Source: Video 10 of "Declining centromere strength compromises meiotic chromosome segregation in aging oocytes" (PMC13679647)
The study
The authors examine centromere proteins and spindle organisation in oocytes and eggs from young and older female mice, and manipulate the centromere proteins CENP-A and CENP-C in living oocytes to test what they do in meiosis.

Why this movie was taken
It is one of a four-movie set (control or CENP-A TRIM-Away, each with mNeonGreen or mNeonGreen-CENP-C). This oocyte was injected with TRIM21 mRNA and a commercial anti-CENP-A antibody to degrade CENP-A, plus mRNA for mNeonGreen-CENP-C, then released from prophase arrest. Magenta is H2B-mScarlet, marking chromosomes; it is the only channel labelled, and mNeonGreen-CENP-C does not appear to be shown. Single panel. Confocal z-stacks were taken every 6 min at 37°C; whether frames are projections is not stated. The printed clock is in hours, with 0 at germinal vesicle breakdown (GVBD); frames run to about 13.4 h. Scale bar 10 µm.

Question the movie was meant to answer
How do chromosomes behave during meiotic division in an oocyte treated to degrade CENP-A and given extra CENP-C?

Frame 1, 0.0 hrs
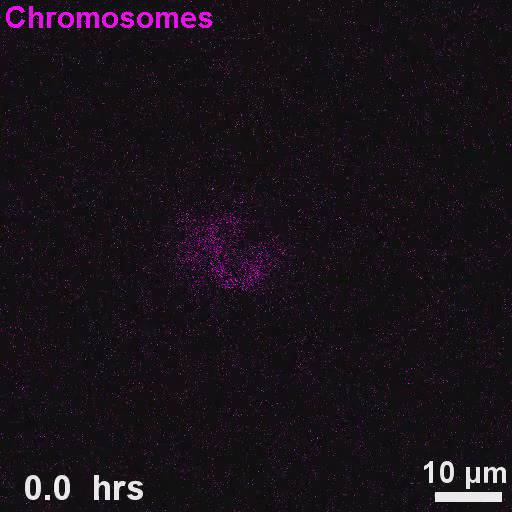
The oocyte has just left its long prophase arrest, and its 20 bivalents, each a pair of homologues held by crossovers and cohesin, are beginning to condense for meiosis I. H2B-mScarlet in the chromatin forms a faint, grainy horseshoe roughly 16 µm across, with no separate bivalents resolved. The unlabelled hollow is probably where the nucleolus sat, since chromatin in fully grown mouse oocytes commonly surrounds it. The envelope is not labelled, so GVBD is taken from the clock. The weak signal may partly reflect H2B-mScarlet still being translated.

In normal mouse oocytes, microtubules then build a spindle without centrosomes, kinetochores attach the bivalents over several hours, and the spindle moves to the cortex. Homologues separate at anaphase I, one set entering the first polar body, and the egg arrests at metaphase II. CENP-A nucleosomes mark the centromere and help anchor CENP-C, which links chromatin to the microtubule-binding outer kinetochore.

Here TRIM21 should send antibody-bound CENP-A to the proteasome, while extra CENP-C is supplied. The test is whether chromosomes can still congress, align and segregate. Neither CENP-A loss nor CENP-C loading is visible, so chromosome behaviour is the only readout.

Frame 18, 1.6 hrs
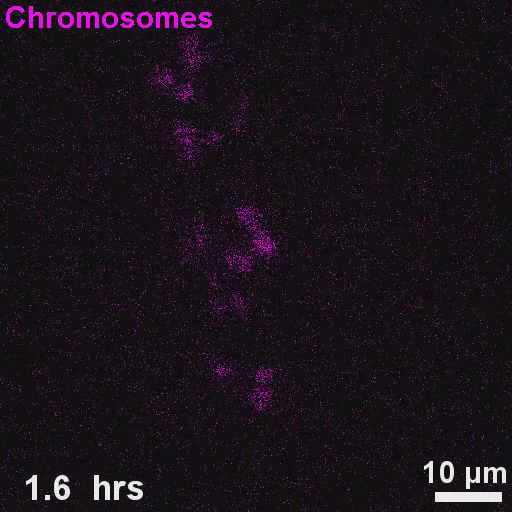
The bivalents have condensed and come apart, but instead of gathering around a young spindle they have scattered through the cytoplasm along one main axis. The chromatin compacted into a tighter crescent by 0.2 h and broke into separate bodies by 0.5 h. Its spread then grew to about 40 µm by 0.7 h and more slowly to roughly 56 µm now, nearly the full width of the oocyte, whose faint cytoplasmic outline is about 64 µm across. Only a dozen or so bodies are resolved, so I cannot count all 20 bivalents or tell whether any have split.

In mouse oocytes, bivalents at this stage usually sit on the surface of a central microtubule ball and then slide into a belt (PMC3816256). Scattering alone does not point to CENP-A loss, though: bivalents in two companion control oocytes also spread, to about 40 µm, and those in the CENP-A TRIM-Away oocyte without extra CENP-C spread less. This oocyte goes about 15 µm beyond its controls. Microtubules or motors are probably pulling bivalents apart without a compact spindle to hold them; weakened kinetochores, excess CENP-C, injection damage or normal variation could each contribute.

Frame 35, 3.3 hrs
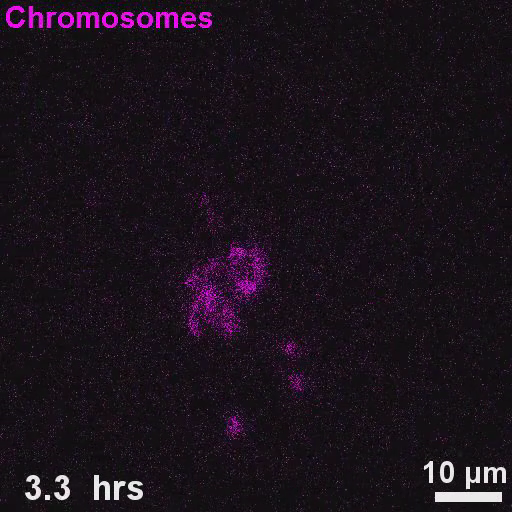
Most of the bivalents are now being gathered into one mass, so the scattering was at least partly reversible and the oocyte can still move its chromosomes inward. They stayed strung over about 50 µm until 2.5 h, some drawn out along the dispersal axis as if under tension. Between 2.7 and 3.0 h, most collapsed quickly into two clumps, which then met to form a mass about 14 µm across, with one lobe a hollow ring.

Microtubules and motors are probably doing this, perhaps as two small arrays fused into one spindle; bivalents ringing a young spindle could give the hollow lobe. Simple chromatin clumping is an alternative, and without a tubulin label I cannot choose. Gathering is incomplete: three bodies remain 13–20 µm from the mass, suggesting poor or missing attachments. Stragglers on the opposite side have faded to a faint streak, having joined the mass or left focus. No metaphase plate has formed.

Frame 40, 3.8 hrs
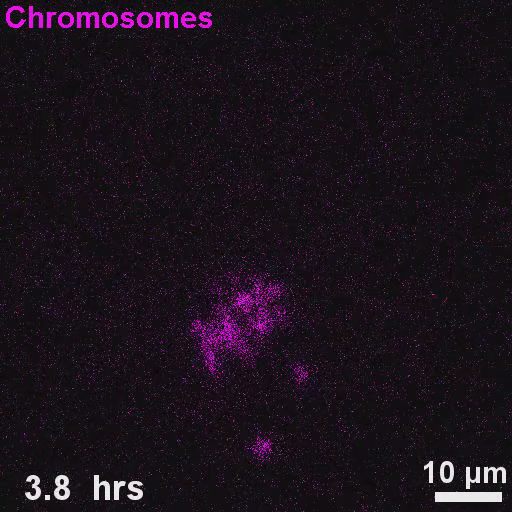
The oocyte is still gathering its bivalents, now by slow capture of single stragglers rather than mass collapse. The two nearest stragglers drew together, overlapped at 3.5 h and parted again. By 3.7 h one lay about 5 µm from the mass edge, and at 3.8 h it is gone, probably incorporated, though it could have left focus. Its partner's distance to the mass centre has fallen from about 17 to 12 µm. The farthest body stays about 19 µm away: it and the mass have both moved roughly 5 µm the same way. The oocyte's faint cytoplasmic outline shifted only 1–2 µm, so most of that is movement inside the cell, perhaps a microtubule array carrying them together.

The ring lobe has lost its clear hollow and the two lobes have largely merged into one ragged, oblique mass about 17 µm long. That fits bivalents still reorganising on a forming spindle, but a chromatin aggregate could look similar. Individual bivalents remain unresolved and no plate is evident. Uneven capture suggests microtubule contact differs between bivalents.

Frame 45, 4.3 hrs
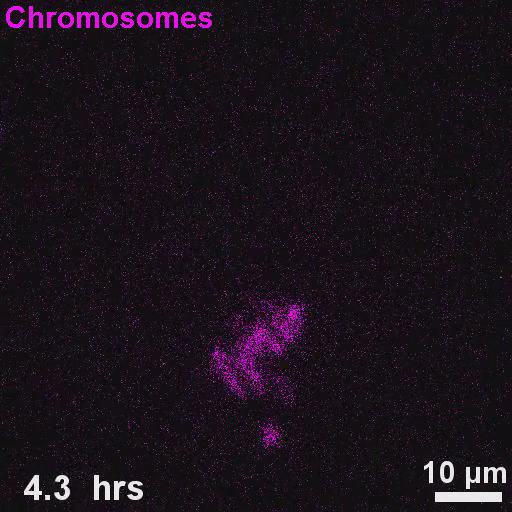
The oocyte has drawn in another straggler, and its gathered bivalents are still rearranging rather than settling into a plate. The nearer straggler covered nearly 6 µm between 3.8 and 3.9 h, about 1 µm/min, and had reached the mass by 4.0 h. That directed run probably reflects microtubule motors or attached fibres.

The mass formed a hollow ring at 4.0 h, opened on one side by 4.2 h, and is now a bent band about 16 µm long with a detached strip and a faint patch beside it. This remodelling argues against an inert chromatin aggregate and fits bivalents moving on a microtubule array, although rotation or focus could contribute. The band might be an early belt, but it is too irregular to call metaphase alignment.

The last distant body's separation from the mass centre has shrunk from about 18 to 13 µm, mostly because the mass moved towards it after 4.1 h. Whole-oocyte drift alone cannot explain that, but it does not show that the body is attached.

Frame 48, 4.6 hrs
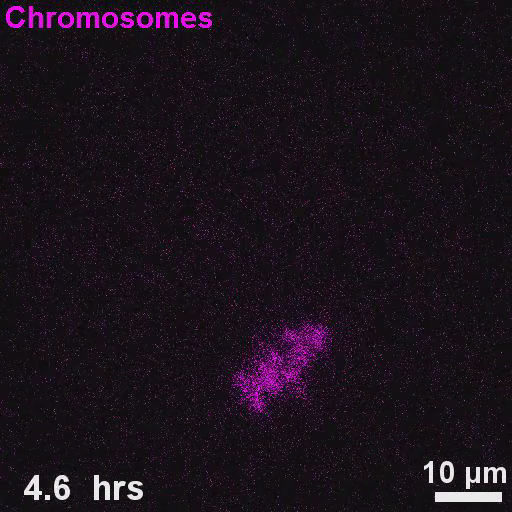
The oocyte has brought all its visible chromatin into one mass for the first time since the bivalents scattered, and that mass is straightening into a band. The last distant body, 5–7 µm from the nearest chromatin at 4.3 h, was gone by 4.4 h, just as the adjacent end of the mass filled in. Capture would require about 1 µm/min, similar to the previous straggler's run, so delivery along microtubules is plausible; loss from focus remains possible.

The detached strip joined that end to form a hook at 4.4 h, which then folded in to leave an oblique band about 17 µm long and 7–9 µm wide. Bivalents moving toward the middle of a bipolar spindle could produce this shape, but its notched outline and protruding end are not those of a tight metaphase plate.

The mass also shifted roughly 4 µm while the oocyte's faint cytoplasmic outline stayed within about 1 µm. It now lies about 15 µm from the cell's centre, against about 5 µm at 3.3 h, so the spindle is probably migrating toward the cortex, as mouse meiosis I spindles do between about 4 and 7 h (PMC6168559). A cell rolling in place could contribute.

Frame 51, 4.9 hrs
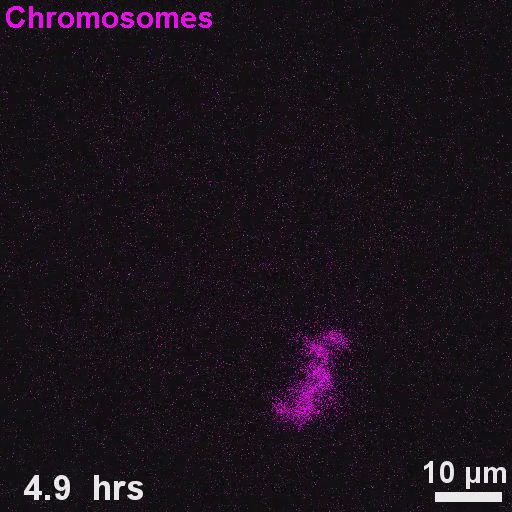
The bivalents are drawing into a narrower band, which fits continued congression toward the middle of a spindle, but alignment is not complete. At 4.6 h the mass was 7–9 µm wide and notched. By 4.7 h its middle had tightened to roughly 4–5 µm and it has stayed slim since, with length only slightly shorter at about 16 µm. The ends lag: one was forked at 4.7–4.8 h, and both now bend away in opposite directions, giving a shallow S. Bivalents at the rim are probably still off the equator, with unstable or one-sided attachments, although a tilted plate could also look bent.

The band has also turned by about 15–20° and its centre has moved about 5 µm, with one end swinging much farther than the other. The oocyte's outline moved only about 1 µm, and the chromatin is now about 19 µm from the cell's centre, up from about 15 µm at 4.6 h. That continues the probable migration of the spindle toward the cortex, turning as it goes, though the cell could also be rolling in place. No chromatin has visibly broken away, and there is no sign of anaphase.

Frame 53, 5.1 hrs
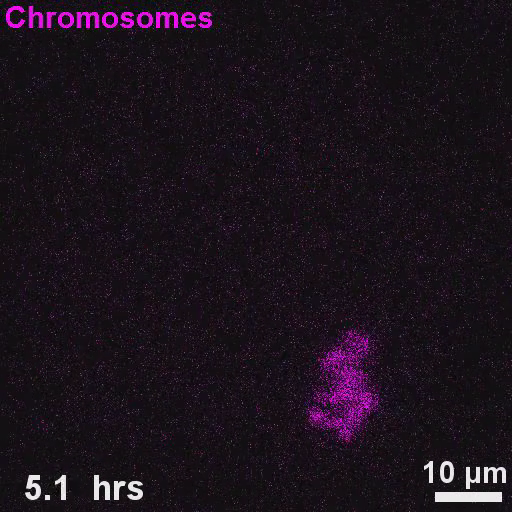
The bivalents in the narrow band are opening into a broader, uneven one as the oocyte carries them outward. By 5.0 h the band had thickened, with one knob of chromatin pushed out on one flank and another nearly separated at the opposite corner. By 5.1 h that half spans about 10 µm, with a notch of little signal inside it, while the other half stays narrower and the total length is about 17 µm.

Bivalents pulled by both poles stretch along the spindle axis, which would widen the band without losing alignment; others may be slipping off the equator as kinetochores swap microtubules, and a plate tilting toward face-on would widen too. The width alone is not a fault: chromosomes in a companion control oocyte form a plate 11–13 µm wide, with similar knobs, through the hour and more before anaphase I. The protruding chromatin leaves on different sides without forming two sets, so this is not anaphase.

The mass also turned roughly 15–20° and moved about 5 µm. It now lies about 23 µm from the centre of a cell about 32 µm in radius, so the spindle is probably still migrating to the cortex.

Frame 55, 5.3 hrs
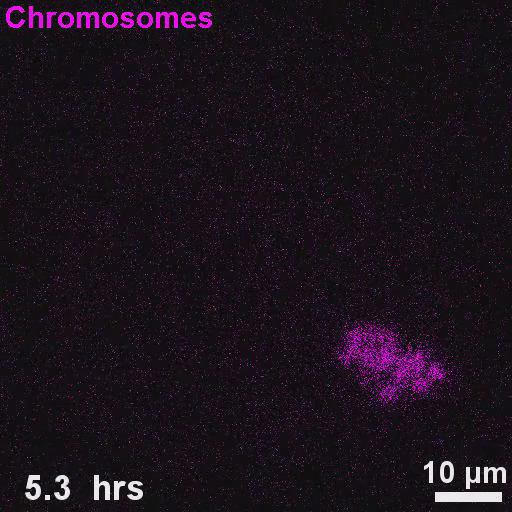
The bivalents now lie side by side as short bars across the band, which is what bivalents stretched between two spindle poles look like, so most have probably gained two-sided attachments. By 5.2 h the mass had loosened into rough parallel bars with weak signal between them, about 17 by 11 µm, with a bright knob on one flank. By 5.3 h those gaps had largely closed, leaving a broad lobe joined to a narrower one with finger-like projections, about 16 µm long overall. A companion control oocyte shows the same comb-like pattern in the hour before anaphase I, so it need not mean failed alignment, though the knob and fingers could be bivalents off the equator and a tilting plate would also change outline. The bars did not part as two sets, so this was not anaphase.

The mass also moved about 7–8 µm, and its long axis turned by perhaps 70°, mostly after 5.2 h, while the oocyte's outline did not shift. It now lies about 26 µm from the cell's centre, close to the cortex. The turn could be the spindle swinging as it arrives or the cell rolling in place. No chromatin has visibly escaped.

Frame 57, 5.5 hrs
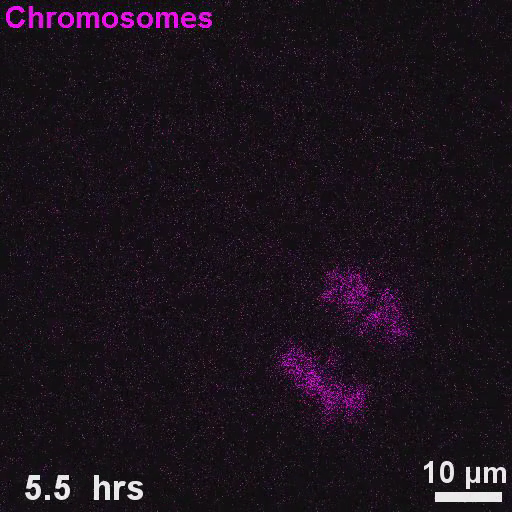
The oocyte has most likely entered anaphase I: its chromatin has split into two roughly parallel sets, each about 16–17 µm long, with centres about 14 µm apart. At 5.4 h it was still one rounded mass, about 16 by 12 µm, so most of the separation took about 6 min, perhaps 1 µm/min per set. APC/C has probably activated separase, cleaving cohesin on chromosome arms so homologues can be pulled apart by kinetochore fibres and spindle elongation. Whole bivalents splitting between two arrays remains possible.

The two sets have similar extents and nearly equal chromatin signal, about 52% and 48% of the total, which suggests that most bivalents had two-sided attachments. The split comes slightly before that of two companion control oocytes, at 5.9 and 6.3 h, a gap that normal variation could cover. One set is broken by a weak gap, and a faint patch inside the other could be a laggard, so the near-even split says nothing about individual chromosomes.

Both sets lie about 20–22 µm from the cell's centre, so the spindle probably lies along the cortex rather than end-on to it.

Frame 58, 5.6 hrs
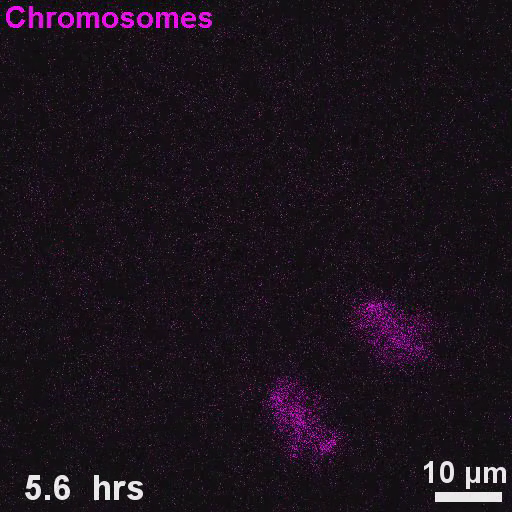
The oocyte is carrying anaphase I forward: its two chromosome sets have moved farther apart, from about 14 to 19 µm between centres, with no chromatin visible in the space between them. That is roughly 0.4 µm/min per set, about half the earlier estimate, which fits a fast initial release followed by slower movement. Spindle elongation is probably contributing, perhaps with kinetochore fibres still shortening. The coordinated movement strengthens the case for anaphase over a chance splitting of the mass.

Both sets are also gathering inward, to about 14 µm long, and the weak gap in one has closed. The faint patch inside the other is no longer separate, so a possible laggard has probably caught up, though it could have left focus. That set still ends in a distinct knob, suggesting uneven poleward movement. The separation axis turned by nearly 20° and the pair shifted about 5 µm, from spindle or whole-oocyte movement. Polar body formation cannot be seen without a membrane label.

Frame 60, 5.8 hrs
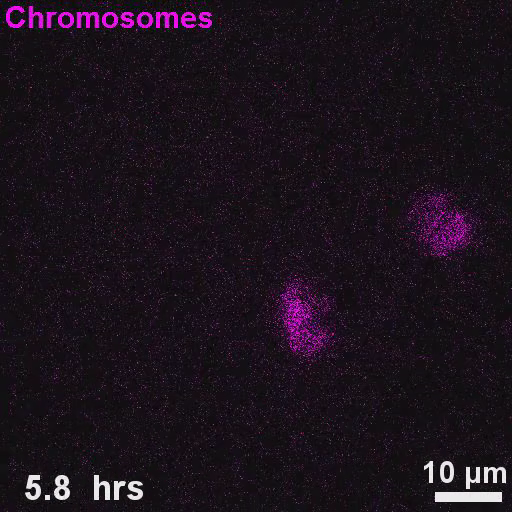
The oocyte is still in anaphase I and is now bringing one chromosome set to its edge. The sets' centres moved from about 19 to 23 µm apart by 5.7 h and to about 25 µm now, an apparent fall from roughly 0.3 to 0.2 µm/min per set. Elongation may be slowing, but over one interval a tilt of the axis in depth would look the same. No chromatin is visible between the sets.

Each set is compacting, but not alike. One has rounded from a 14 µm band to a body about 10 µm across; the other is a crescent about 12 µm long, opening toward its partner. Its former end knob has merged into one trailing arm, which fits outer chromosomes lagging behind the centre, though a change in tilt could contribute.

Both sets also moved together by some 13–16 µm, mostly after 5.7 h, while the oocyte's outline stayed nearly still, so this is not drift of the whole cell. At 5.6 h both lay about 26 µm from the cell's centre; now the rounder set is at the outline, about 32 µm out, and the crescent about 14 µm. The spindle is probably turning end-on to the cortex, or the cell has rolled in place, and the rounder set is probably headed for the polar body.

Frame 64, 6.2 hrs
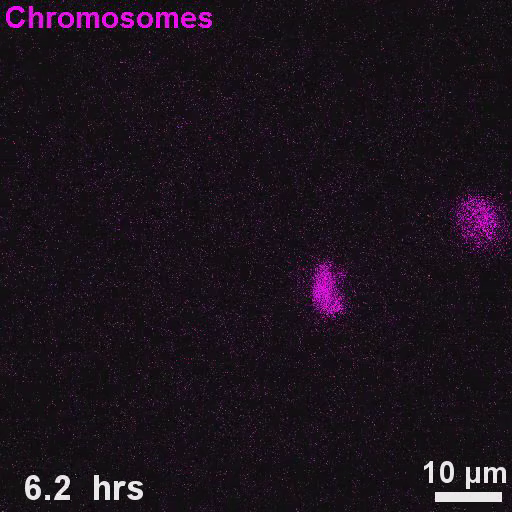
The oocyte has probably passed from anaphase I into polar body formation, as its two chromosome sets stop moving apart and become compact. Their centres went from about 25 to 30 µm apart by 5.9 h, close to 0.4 µm/min per set, then came back to 27 µm at 6.0 h and 25 µm by 6.1 h, where they remain. Separation to full spread took about 25–30 min, close to the 25 min reported for anaphase I in mouse oocytes (PMC6168559). Cytokinesis squeezing the spindle midzone into a midbody could draw the sets together afterwards, but tilt of the axis in depth would also shorten the measured distance.

The crescent's trailing arms folded in, leaving a dense bar about 9 µm long and 5 µm wide, roughly perpendicular to the separation axis. The other set pulled in a protruding lobe after 5.9 h and is now a rounder, more diffuse body about 8 µm across. It has passed beyond the oocyte's faint outline, to about 37 µm from the cell's centre against an outline radius of 32 µm, so it is probably polar body chromatin in a cortical protrusion. The bar stays about 15 µm from the centre. No chromatin is visible between them, so no bridge or laggard is evident.

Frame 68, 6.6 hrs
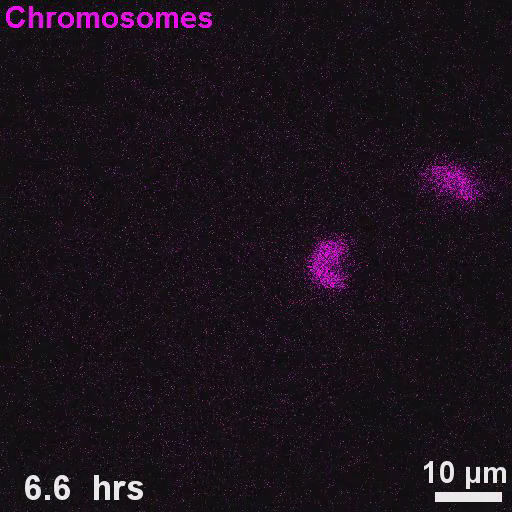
The oocyte is probably in late telophase I: its two chromosome sets stay condensed and still draw closer together, from about 25 µm between centres at 6.3 h to 22 µm by 6.6 h, where the approach nearly stops. Cytokinesis compacting the midzone, or spindle disassembly, could cause this. The axis between the sets also turned about 10°, so tilt in depth remains possible. In normal mouse oocytes, no interphase nucleus forms between the meiotic divisions, and neither set shows chromatin spreading into one here.

The bar-shaped set has curved into a crescent about 8 µm long, opening toward its partner, perhaps around remaining central-spindle microtubules or as the meiosis II spindle starts to assemble. The rounder set has become a bar roughly 9 by 5 µm, lying across the axis, so it was probably a disc that turned edge-on. It still lies just outside the oocyte's outline, about 34 µm from the cell's centre, while the crescent is well inside at about 14 µm. The egg therefore probably keeps the crescent. No chromatin trails between them.

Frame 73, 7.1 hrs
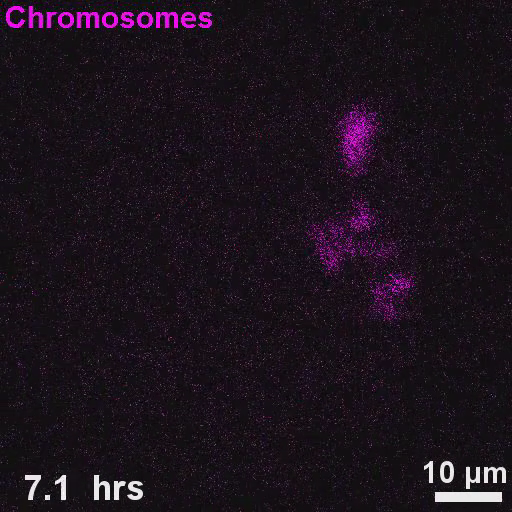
The egg has probably entered prometaphase II, because its chromosome set has come apart while the presumed polar body set stays compact. The crescent closed into a small ring by 6.7 h, opened by 6.8 h, and broke into strands and clusters by 6.9 h. It grew from about 8 µm to roughly 18 µm across, mostly between 6.7 and 7.0 h. CDK1 activity is probably rising again and microtubules are pulling the chromosomes outward as a new spindle forms, so the crescent was likely its first sign. The other set, still about 10 by 5 µm, has swung from lying across the axis to pointing along it and now overlaps the oocyte's outline, as a polar body rolling over the egg's surface might.

Opening to this width is not itself a fault: egg chromosomes in two companion control oocytes also loosened to 17–18 µm at this stage. The detached cluster is a wider separation, and may mean slow gathering by microtubules. Early splitting into chromatids is possible but unresolved.

At 7.0 h a continuous strand of chromatin joined the two sets; by 7.1 h a gap of about 3 µm had opened. Overlap in depth could explain it, or a chromosome still shared between the sets.

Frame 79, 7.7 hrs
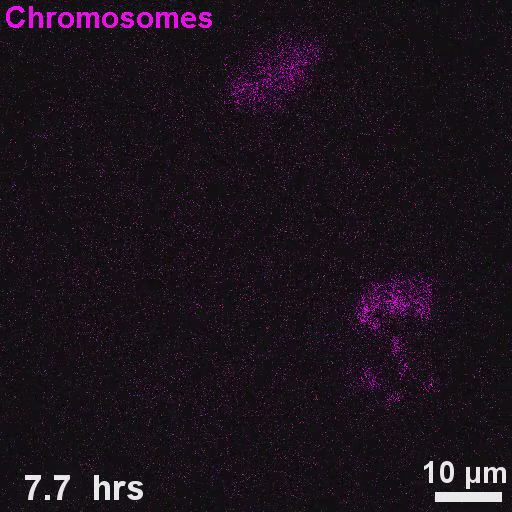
The egg has probably begun congressing its chromosomes for meiosis II, but incompletely. The scattered set was still loose strands at 7.2 h, then most gathered by 7.4 h into a band about 11 µm wide, perhaps an early plate. Several small bodies remain 11–15 µm beyond it, all on the side away from the other set. That distance would suit chromosomes stuck near one spindle pole, with unstable or one-sided attachments, or single chromatids that cannot align. A few lie between this group and the band, as if in transit, but the group has persisted since 7.3 h.

The partner set kept a tapered tail toward the egg's chromosomes at 7.2–7.4 h, and one faint body lay midway in the gap at 7.3 h. Both are gone now, so the link seen at 7.0 h did not last, but a chromosome may have been caught between the sets.

The partner set has spread from about 10 to 15 µm long and dimmed without resolving into chromosomes, which fits polar body chromatin loosening, though tilt or depth could contribute. The sets' centres have moved from about 18 to 38 µm apart, slowing after 7.5 h. The partner moved about 15 µm and the egg's set about 8 µm while the oocyte's outline stayed put, so the polar body is probably shifting over the egg's surface.

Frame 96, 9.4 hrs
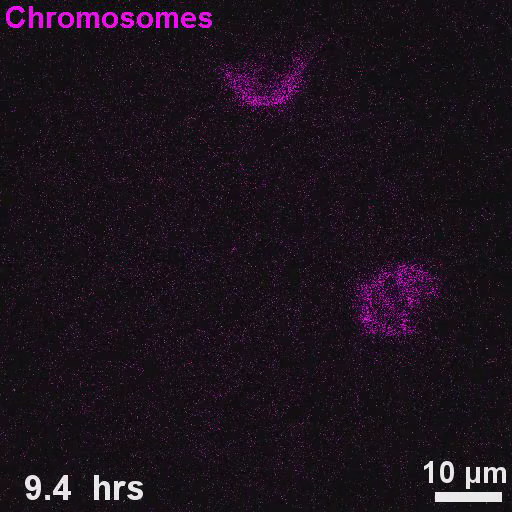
The egg has drawn most of its stragglers into the main chromosome group and probably holds a bipolar meiosis II spindle, though alignment has been unstable. By 8.0 h most of the group beyond the band had joined it, but one body had appeared on the opposite side, toward the partner set. From 8.3 to 8.7 h single bodies sat about 13 µm to either side of the band, where the poles of a spindle roughly 26 µm long would lie. Such pole-bound bodies probably lack stable two-sided attachment. Each carries about 60–80% of an average egg chromosome's H2B signal, which suits either a small chromosome or a single chromatid.

The partner-side body was gone by 8.8 h, but one or two bodies stayed on the other side until 9.3 h, drifting round the band's edge, and none is visible now. Meanwhile the band rounded into an open ring about 12 µm across. A plate turned face-on would look like this and hide polar chromosomes above or below it, so full capture is unproven.

The presumed polar body chromatin compacted, then opened by 9.4 h into a cup about 14 µm wide, perhaps wrapped around an unlabelled structure. The sets remain roughly 37–42 µm apart, with no sign of anaphase II.

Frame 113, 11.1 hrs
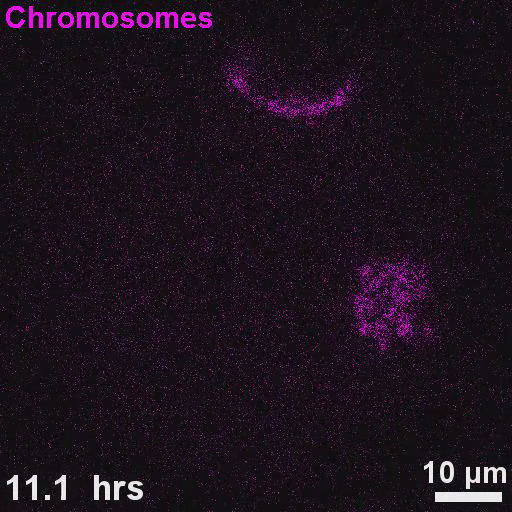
The egg is probably holding near metaphase II with its chromosomes gathered but not settled: they stay in one cluster about 10–13 µm across, with no split into two sets. In normal mouse eggs, Emi2 restrains APC/C until fertilisation, so this pause is expected, although alignment defects could also delay anaphase.

The cluster alternates between an open ring and a filled, lumpy patch, as chromosomes seen roughly face-on around a spindle might. One body sat 8–9 µm from its centre from 9.7 to 10.3 h, was gone by 10.5 h, and a faint patch is back at the same corner now. That suggests at least one weakly attached chromosome or chromatid, though focus could make it come and go.

The presumed polar body chromatin widened from a 14 µm cup to a thin arc about 20 µm across by 9.7 h, then held that shape. Its smooth, stable curve suggests chromatin flattened against a boundary, perhaps the polar body's cortex or a large unlabelled compartment.

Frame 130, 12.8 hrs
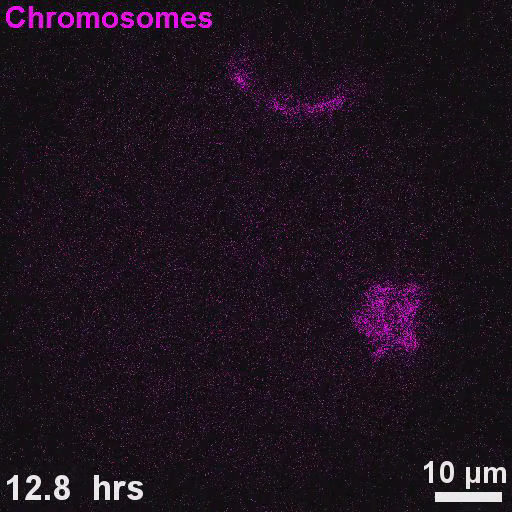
The egg is still holding its chromosomes in one group, with no sign of anaphase II, which fits continued metaphase II arrest without fertilisation. The corner patch seen at 11.1 h was gone by 11.4 h, and the cluster became its most regular at 11.9–12.2 h, first a round network with gaps and then a filled disc, each about 11–12 µm across. That could be a fairly even plate seen face-on.

The order did not last. By 12.5 h the cluster was lobed, and a small body lay about 11 µm from its centre, on the side toward the partner set, perhaps with a faint trail between them. It is gone at 12.8 h, either recaptured or out of focus, while the cluster remains jagged and more filled in. A chromosome or chromatid probably lost stable attachment, though changing tilt could also alter the cluster's outline.

The presumed polar body arc keeps its curve but is dimmer, with a knob at one end now partly separated by a weak gap; its chromatin may be thinning or degrading.

